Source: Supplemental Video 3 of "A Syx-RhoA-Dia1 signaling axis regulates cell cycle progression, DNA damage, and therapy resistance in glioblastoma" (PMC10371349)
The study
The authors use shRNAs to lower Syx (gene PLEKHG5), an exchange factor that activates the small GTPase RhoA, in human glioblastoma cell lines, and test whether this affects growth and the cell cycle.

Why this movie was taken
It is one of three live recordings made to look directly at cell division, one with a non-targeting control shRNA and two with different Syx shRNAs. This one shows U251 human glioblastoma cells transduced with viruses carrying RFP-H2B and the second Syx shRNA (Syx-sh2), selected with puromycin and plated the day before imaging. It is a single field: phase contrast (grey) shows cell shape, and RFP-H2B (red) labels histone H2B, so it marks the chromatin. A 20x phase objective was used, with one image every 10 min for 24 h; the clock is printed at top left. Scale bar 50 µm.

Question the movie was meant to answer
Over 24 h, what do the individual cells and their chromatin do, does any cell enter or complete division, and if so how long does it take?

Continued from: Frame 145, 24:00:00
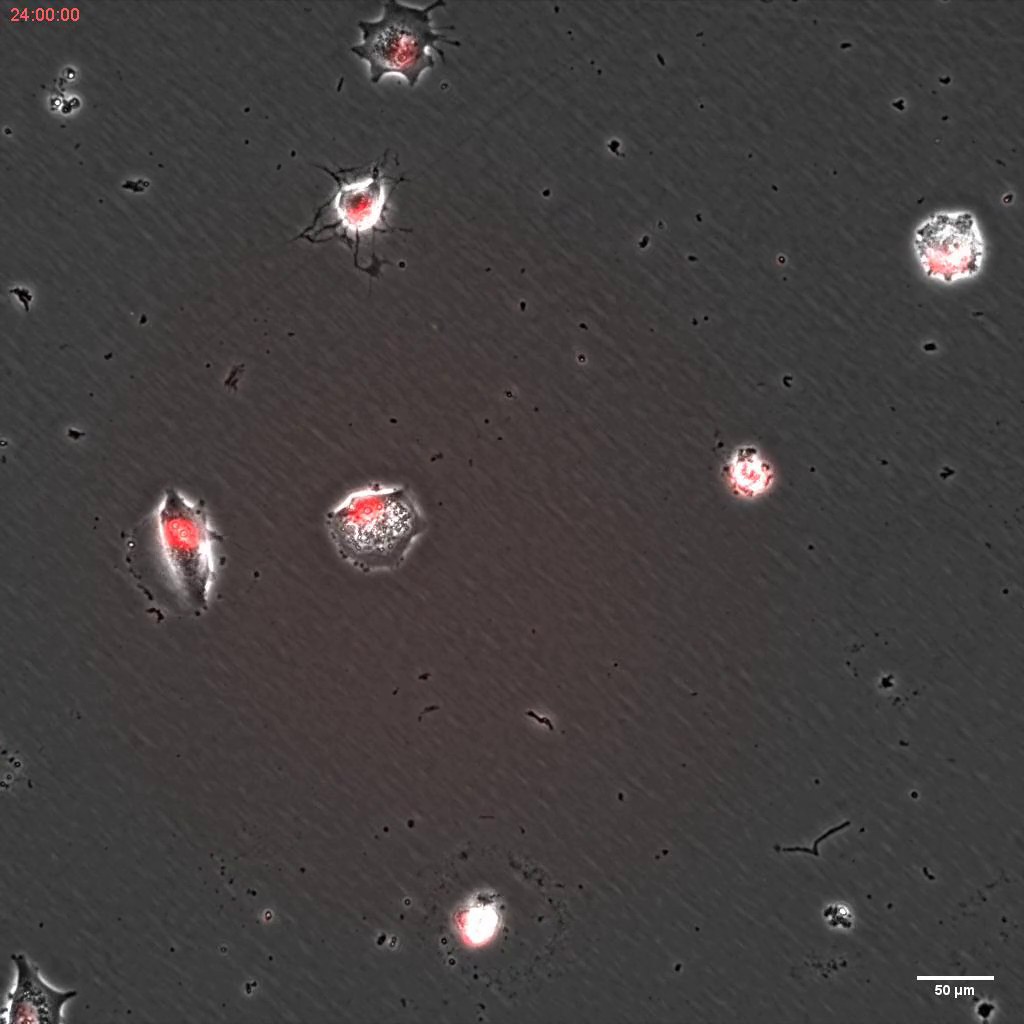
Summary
Dividing glioblastoma cells condense their chromatin, round up, segregate chromosomes and split. RhoA drives the contraction behind rounding and cytokinesis; Syx is one of its activators. Over 24 h, the eight or so Syx-sh2 cells produced no daughters and hardly moved. They mainly remodelled their shape, repositioned nuclei and, in some, contracted or collapsed.

The larger granular cell formed concave, probably tension-bearing margins from 00:30, moved its nucleus back and forth between 03:50 and 08:00, withdrew much of its lamella between 12:20 and 16:00, and ended elongated, with nucleolus-like areas visible in its H2B. The widest flat cell slowly withdrew one side of its lamella from about 02:50, by some 35 µm, then collapsed into a ball between 11:40 and 11:50. The small angular cell spread, then collapsed between 15:50 and 16:00. Neither respread or divided, and each later swelled a blister as its bright body suddenly shrank, at 19:10 and 21:30, so death is much likelier than mitosis. The isolated star-shaped cell frayed from about 12:20 and contracted gradually, but kept its anchored processes. The round cell's chromatin rearranged repeatedly without separating. Contractility therefore persists, although knockdown in each cell is not shown.

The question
No cell completed division, and none showed a clear metaphase plate or anaphase, so there is no division time to measure. The movie answers this clearly for completed division: 10-minute sampling could miss anaphase itself, but not lasting daughter pairs. The same sampling catches division in the companion recordings: control cells round up and leave daughter pairs, and at least two Syx-sh1 cells divide, beginning to cleave 40 and 60 min after rounding. Entry into mitosis is answered only partly. The flat cells keep interphase-like nuclei, up to the frame before each collapse, but the bright balls hide most of their chromatin, so the H2B rim seen at their edges says little, and arrest is not formally excluded there or in the always-round cell. Published U251 doubling times are about 23 h for wild-type and 29 h for PLEKHG5-knockout cells (PMC7736842), so roughly six to eight divisions would be expected. Their absence fits a block or delay before mitosis plus cell loss, but this field is far sparser than the control, and Syx-sh1 cells did divide, so it cannot be attributed to Syx alone.

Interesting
1. Two spread cells collapse within 10 minutes despite lowered Syx, then blister 7 and 5.5 hours later; a Syx-sh1 cell does much the same. Other RhoA activators may sustain contraction, or death may trigger it, as caspase-cleaved ROCK1 does in mouse fibroblasts (PMC8087448). Ballooning would fit secondary necrosis (PMC5216131). I am confident of the collapse and blisters, fairly confident of death. Caspase and membrane-integrity reporters, phospho-H3 staining and ROCK inhibition would test this, with Syx levels measured.

2. The widest flat cell has a small H2B body, a side lobe by 01:00 and separate by 08:00, hours before its collapse. It could be a micronucleus from an earlier segregation error, a nuclear bleb or engulfed chromatin. Confidence is low to moderate, and any link to collapse is a guess. Lamin B1 and cGAS staining, plus imaging from transduction onward, would help.

3. Labelled nuclei here shift a median of about 4 µm in 3 h, against 14 in the Syx-sh1 field and 27 in the control. Slow adhesion turnover is possible, as Syx loss lowers active RhoA in other cells (PMC4582117), but so are stress and low density. The immobility is clear, its cause uncertain. Compare tracking and paxillin turnover in control, knockdown and shRNA-resistant Syx rescue cells at matched density.

